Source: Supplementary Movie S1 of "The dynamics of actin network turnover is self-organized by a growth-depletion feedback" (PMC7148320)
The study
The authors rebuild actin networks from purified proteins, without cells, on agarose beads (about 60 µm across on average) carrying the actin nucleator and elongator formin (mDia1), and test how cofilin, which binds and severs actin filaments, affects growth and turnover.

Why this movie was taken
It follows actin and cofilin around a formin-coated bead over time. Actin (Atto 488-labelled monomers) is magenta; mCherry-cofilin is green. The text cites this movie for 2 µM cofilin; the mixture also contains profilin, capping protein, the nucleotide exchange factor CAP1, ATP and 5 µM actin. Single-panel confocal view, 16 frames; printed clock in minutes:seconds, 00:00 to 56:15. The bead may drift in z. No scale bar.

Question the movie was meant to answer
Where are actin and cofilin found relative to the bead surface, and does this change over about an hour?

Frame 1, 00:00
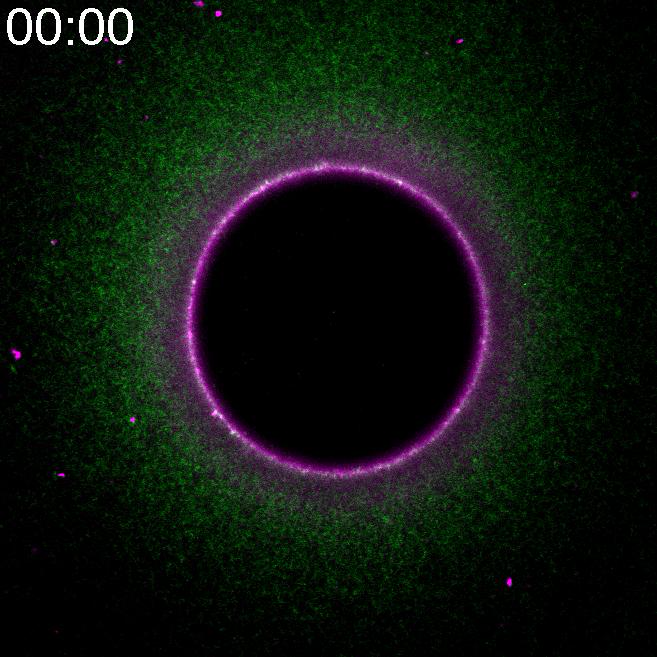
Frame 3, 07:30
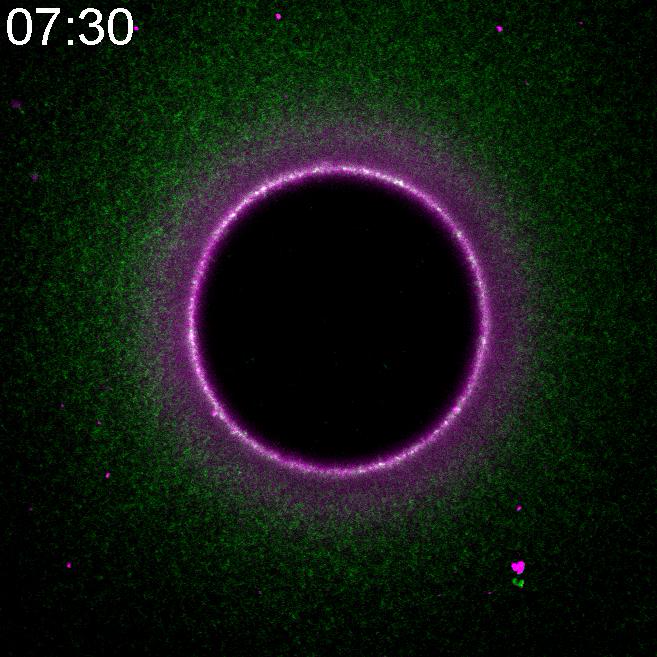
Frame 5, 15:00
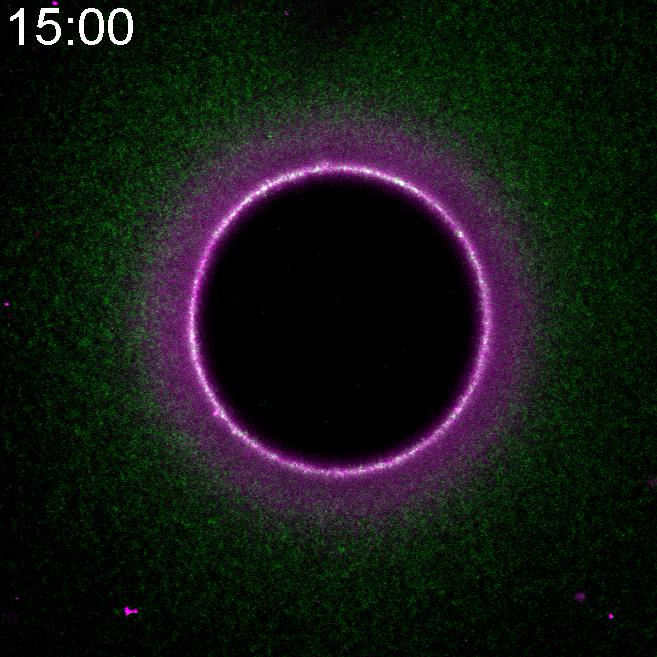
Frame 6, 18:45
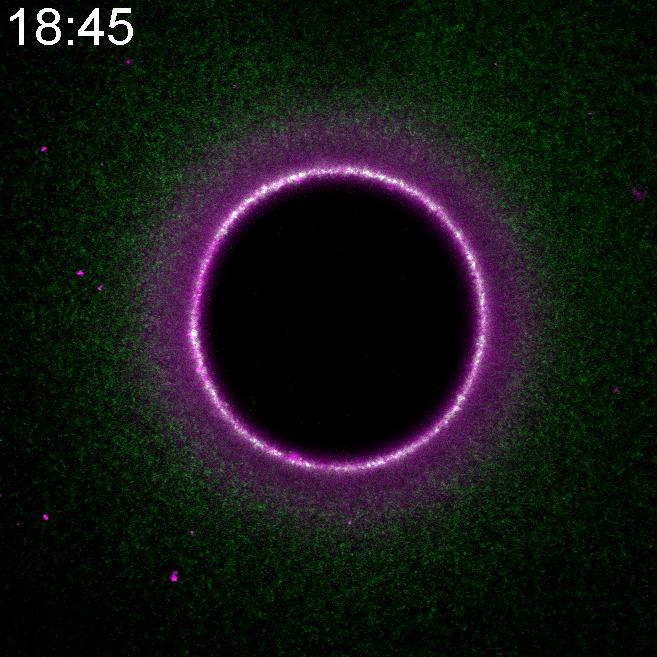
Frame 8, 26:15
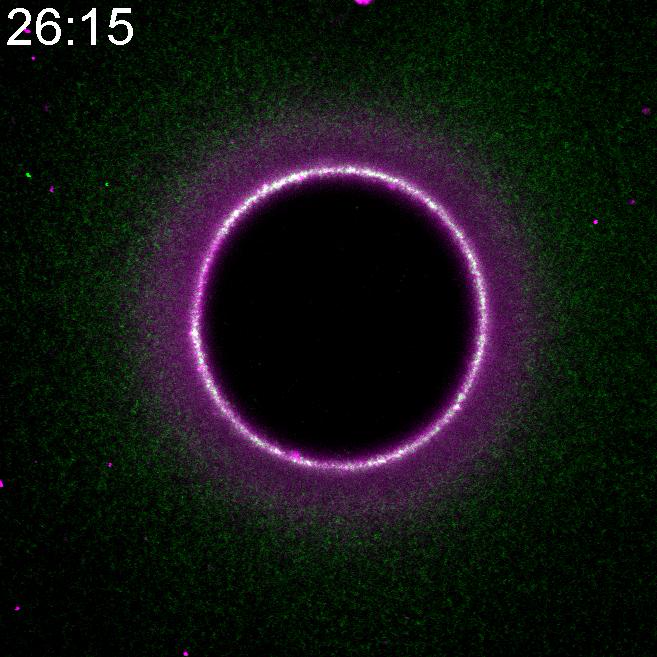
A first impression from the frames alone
Cofilin accumulates for an hour on the surface where the youngest actin should be. Seen: the rim starts actin-dominated with scattered cofilin-rich spots, becomes nearly continuous by 26:15 and reaches a white to slightly cofilin-dominated state by 56:15, while rim actin changes little. Established: cofilin prefers ADP-actin, so a formin surface fed with profilin-ATP-actin should be the least favourable site. Inference: a second, non-elongating actin population may be retained and ageing on the bead, for example filaments on stalled formin or short filaments trapped under the network. Cofilin adsorption to the bead or to mDia1 is the main rival. Frames with similar bead outlines show the same trend, so focus alone does not explain it; rim pixels are partly saturated.

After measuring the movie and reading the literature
Cofilin slowly coats the bead growing actin
On one bead that grows actin filaments from its surface, the filament-cutting protein cofilin built up for an hour in a thin ring at that surface, inside a cofilin-poor gap, although the authors describe cofilin there as sparse; a second movie shows such rings on 4 of 10 beads.

Formin on these beads should hold the newest actin, a poor partner for cofilin, and the authors call cofilin sparse there for an hour. The deciding control, cofilin on formin beads without actin, was not found in the paper and cannot be run here, so only the pattern, not its cause, is established.

Seen, on one bead. Rim cofilin rises 2.7-fold and actin 1.35-fold; cofilin per actin doubles from 0.45 to 0.90, also at unsaturated positions. All 24 sectors rise, with a time constant near 41 min. Frames with the same bead outline still show it, although outline and time are correlated. Bleed-through and gain do not fit: at a fixed actin level green rises at rim brightness and falls at network brightness. The rim turns white, not cofilin-dominated.

Repeats. In S2, 4 of 10 beads grow a thin ring well above an off-bead null; on 2 it lasts and remains strong to 58 min, on 2 it peaks near 12 min and falls, and on 6 there is no clear ring (picture). In S3 rim cofilin peaks near 20 min and declines with actin.

Meaning. Loaded wall, bare gap, loaded outer network is not what one population of outward-growing filaments should give, which points to a second compartment on the bead (inference). I lean to actin-bound cofilin in the bead's outer layer, but adsorption is almost as likely. Three results count against my reading: surface actin recovers almost fully after bleaching at 2 µM throughout the hour; the rise does not follow starting rim actin from sector to sector; and the published 2 µM profile falls at the surface. The first reader's ageing, non-elongating actin can be a minority at most.

The source. It reports and explains a surface cofilin peak at 100 nM. At 2 µM it says and plots the opposite, yet its Fig. 1a rim whitens, and Supplementary Fig. S4b prints a thin cofilin line, gap and halo without comment. What remains new is the measured slow rise under a 2 µM-type halo, and that the authors' slowed-growth account does not give the gap. PMC6586355, formin beads with cofilin, describes no such ring in the passages read. The match of file to movie, and its dose, are assumed.

Next: formin beads with mCherry-cofilin and no actin, then two-colour bleaching on the rim.

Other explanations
1. Adsorption of mCherry-cofilin to Ni-NTA agarose or mDia1 without actin: about 35%, hardly separable from the favourite. For: slow saturating rise, rise unrelated to starting actin, ring independent of halo. Against: cleaved GST fusion, no His-tag stated; rim cofilin falls with actin in S3 and on S2 bead E, though focus and bead type differ. Residual His-CAP1 (tag cleaved and removed) is a minor variant.
2. The authors' 100 nM explanation, slower elongation so ADP-actin reaches the surface: about 18%. For: their 100 nM surface ratio rises about 0.25 to 1.0; trough cofilin falls here too. Against: one slowed population should decorate the trough as much as the wall; 2 µM FRAP stays fast.
3. Movie nearer the 100 nM condition: possible and compatible with any mechanism. It has a wall peak as at 100 nM, but also the broad halo maximum of 2 µM; 2 µM images also whiten at the rim.
4. Focus drift, bleed-through, saturation or gain as main cause: about 9%. Tests in checks argue against each; time and radius remain correlated.

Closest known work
Nearest: PMC7148320 (source, opened): same beads; reports and explains a late surface cofilin peak at 100 nM, shows the ring undescribed in Fig. 1a and S4b, and calls cofilin sparse there at 2 µM. Left as new: the measured hour-long rise under a 2 µM-type halo, and the argument that the gap is not explained by slower elongation.
PMC6586355 (passages): yeast formin beads with 0-10 µM ADF/cofilin; net assembly; states no known direct ADF/cofilin effect on formin nucleation or elongation; no rim in passages read.
PMC6417862 (passages): Arp2/3 networks, cofilin binding and local depletion; no build-up at the nucleating surface in passages read.
PMC10692737 (passages): CAP1 slows and displaces mDia1; single filaments, no beads.
PMC10152149 (passages): Arp2/3-type bead motility with recycling; not about a rim.
PMC5505869 (passages): single filaments with ADF, capping protein, anchored mDia1; no surface build-up in passages read.
Nine searches (22-24, 26, 27, 31, 32, 35, 36) gave nothing closer; Michelot 2007 on formin beads did not appear and was not checked.

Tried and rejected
Focus-only account; bleed-through; gain (halo falls while rim rises); actin saturation faking the ratio; His-tagged cofilin (not supported). Patch tracking across all frames inconclusive. S2 measurements: a check failed (wrong start positions); a check had loose fits, including five beads falsely flagged at 0 min, so its flags are not used; a check failed (circles slid out to the halo); a check, with a null, is the one relied on. In a check scores of 20-70 at the halo edge of large beads are not counted as rings. 'Slightly cofilin-dominated' rim rejected (mean ratio 0.90).

